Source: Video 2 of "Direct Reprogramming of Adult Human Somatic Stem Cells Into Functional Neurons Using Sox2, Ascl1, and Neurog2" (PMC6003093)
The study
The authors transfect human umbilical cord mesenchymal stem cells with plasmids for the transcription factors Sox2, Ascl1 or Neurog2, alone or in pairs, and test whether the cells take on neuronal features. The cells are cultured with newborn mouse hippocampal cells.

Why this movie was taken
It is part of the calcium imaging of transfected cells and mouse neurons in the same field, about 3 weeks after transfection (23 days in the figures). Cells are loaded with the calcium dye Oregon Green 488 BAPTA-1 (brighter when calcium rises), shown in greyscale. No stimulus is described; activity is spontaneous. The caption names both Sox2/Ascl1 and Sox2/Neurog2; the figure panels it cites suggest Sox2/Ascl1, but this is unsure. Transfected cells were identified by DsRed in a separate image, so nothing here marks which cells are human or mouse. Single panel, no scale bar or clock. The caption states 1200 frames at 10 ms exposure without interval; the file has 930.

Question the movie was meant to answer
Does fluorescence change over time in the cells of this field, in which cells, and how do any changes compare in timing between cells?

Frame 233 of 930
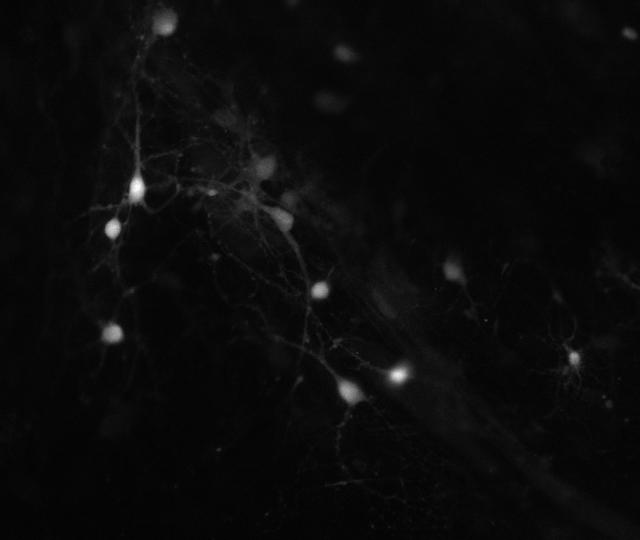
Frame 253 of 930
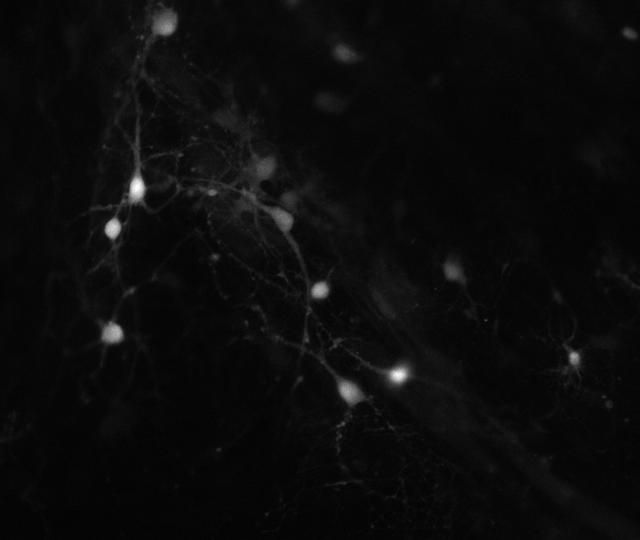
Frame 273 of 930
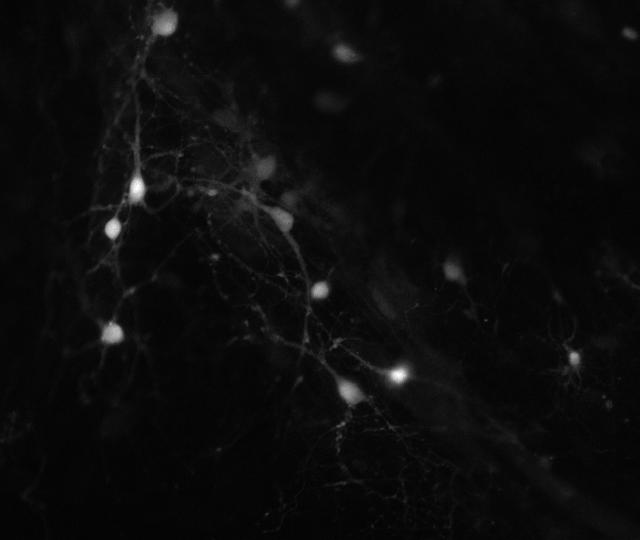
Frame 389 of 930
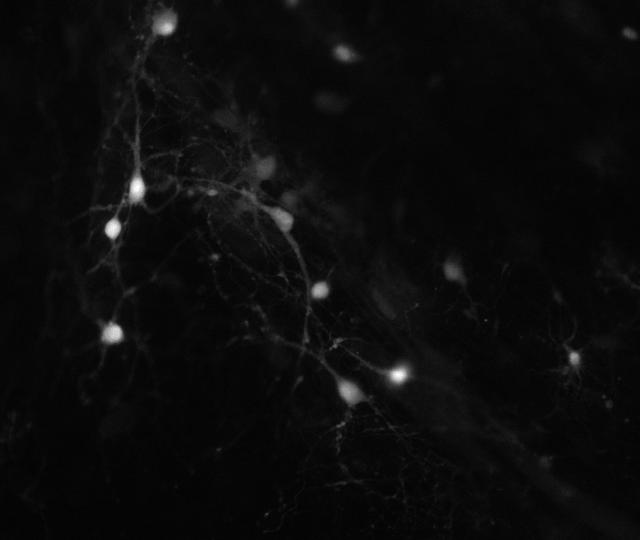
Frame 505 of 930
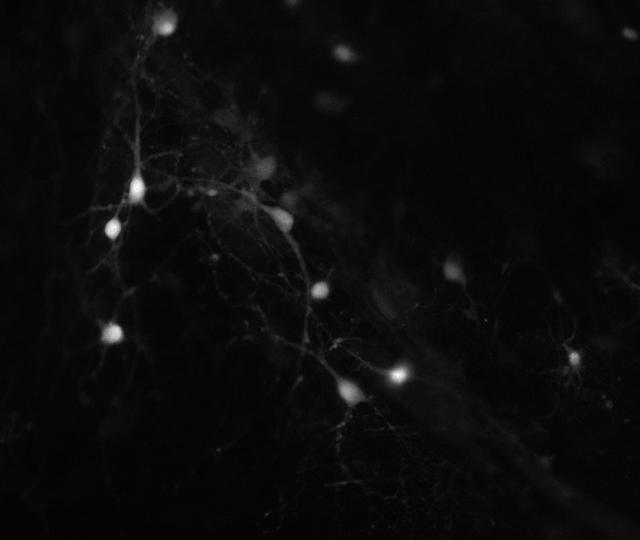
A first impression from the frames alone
Strong calcium rise along the lower neuron's dendritic path while its soma stays at rest. Seen: beads and short branches along this path gain about 45% or more in the first event while the lower neuron's soma is flat and its proximal dendrite gains little. In the second event processes along much the same path light up together with that neuron. Two readings follow. The beads may be axonal varicosities of active cells lying on the dendrite, which would be presynaptic input made visible. Or they may be the lower neuron's own distal branches, with synaptic or local dendritic calcium entry that does not trigger somatic spikes. Local NMDA or dendritic calcium signals without somatic firing are known in hippocampal neurons. The notes favoured axons; the shared path keeps the second reading open.

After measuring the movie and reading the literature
Calcium beads flank a quiet neuron's dendrites
In a first burst of network activity, 22 small spots along one neuron's branches brighten while its cell body stays almost flat, and all 22 brighten again just before that cell body joins the second burst; they look more like axon terminals of other cells lying on the dendrite than signals of the dendrite itself, but this is not proven.

What cannot be tested comes first: this file has no fill, stain or receptor block, so who owns the bright beads is inferred.

The observation holds. In the first event, from frame 241, spots along the lower neuron's apical and basal branches brighten by about 35-180%, while its soma changes by 0.3%. The soma is not insensitive: it rises 73% in the second event. It is not perfectly flat either, reaching about 1.1% late in the first event.

The first reader missed that the pattern returns. At frames 739-743, before the soma starts to rise at 745, 22 of 22 first-event peaks on branches connected to that soma rise again, as do 20 of 21 peaks lying off any dendrite; on other processes only 10 of 18 do. A quiet interval gives no peaks, and only 0.8% of dim pixels on the same branches pass the test. On those branches the two maps correlate at 0.92, but the first-event map is unrelated to the neuron's own later signal (0.03). This is one neuron and two events.

The beads look mainly axonal, probability 0.6. Thin beaded fibres leave the dendrite, and one long arc runs into the basal hot spot. Peaks off the dendrite are as strong and as repeatable as those on it. The distal border of the apical hot spot is steep and its far side never fills.

Several measurements point the other way. The apical segment follows the dendrite with similar width, fades toward the soma, and the shaft fills later. On-dendrite peaks reach half height no later than off-dendrite ones, and slightly earlier, so axons are not seen to lead. A dendritic contribution is about even odds, though as main source I give it 0.25.

In the one other movie, one large quiet cell shows the same: 29 of 29 peaks of a small event recur in a precursor, although its soma does rise slightly. In the main movie a second quiet cell has 31 of 38 nearby peaks recurring.

Figures 3, 4 and 5 and the supplement do not show this. Figure 3 is this field and plots only the induced neuron. Hand-placed DsRed branches matched both events equally, so human-to-mouse output remains untested.

Local dendritic calcium with a quiet soma is already published (PMC6428725), and bouton calcium is routine (PMC6664352). What is left is a neat case of a known kind.

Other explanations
A. Local postsynaptic calcium entry in the lower neuron without detectable somatic firing (0.25 as main source; about 0.5 that it contributes). For: the shape, gradient, late shaft filling and slightly earlier half-rise above, and recurrence of all 22 sites before the somatic step. Against: equally strong, equally recurrent peaks off the dendrite, fibres crossing it, steep distal border.
B. Dendrites of neighbouring event-1 cells, e.g. the right neuron at (399,376) (0.1). For: that cell is active (12.7%) and near. Against: many hot sites are thin, beaded and far from its visible process.
C. Terminals of the human induced neuron at the basal patch (0.1, overlaps the axonal reading). Fig. 3H shows thin DsRed branches here. Digitised by eye, they rank in the top 1% of shifts for both event 1 and the fast step, so the test does not discriminate; bleed-through is present.
D. Artefact (drift, focus, compression, scaling): below 0.03; 0 control peaks, null control maps and an unclipped soma.

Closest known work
Nearest opened: PMC6428725 (passages). Hippocampal CA1 interneuron dendrites show local calcium events defined by absence of a concomitant somatic transient. Same: local branch signals with a quiet soma. Differs: two-photon imaging in awake mice, labelled cells with dendrites traced to the soma; here ownership of the beads is unknown and they recur before the soma joins.
PMC11239177 (opened, passages): spontaneous synaptic calcium at confined sites on identified, patched dendrites. Differs: cell identified, spikes blocked, depolarised.
PMC6664352 (opened, passages): review; boutons report presynaptic spiking, dendrites report synaptic input or local events, neuropil contaminates. It covers both readings in general.
PMC6477507, PMC6060260 (not opened): bouton calcium imaging in hippocampal neurons.
Left as new: only the case, a repeatable set of sites lighting before the soma in a bulk-loaded human-mouse co-culture. Seven title/abstract searches.

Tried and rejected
Rejected: drift, saturation and compression (0 control peaks, null maps, unclipped soma); an insensitive soma (73% in event 2); map correlation driven by the active right neuron (r rises to 0.89-0.92 when it is masked).
Inconclusive or against: timing on versus off the dendrite (no axonal lead); ridge width and sub-pixel offset; hand-registered DsRed arbor (matches both events). Against generality: only 10 of 18 peaks on other masked processes recur. Not given: real milliseconds, as playback timing is uncertain.

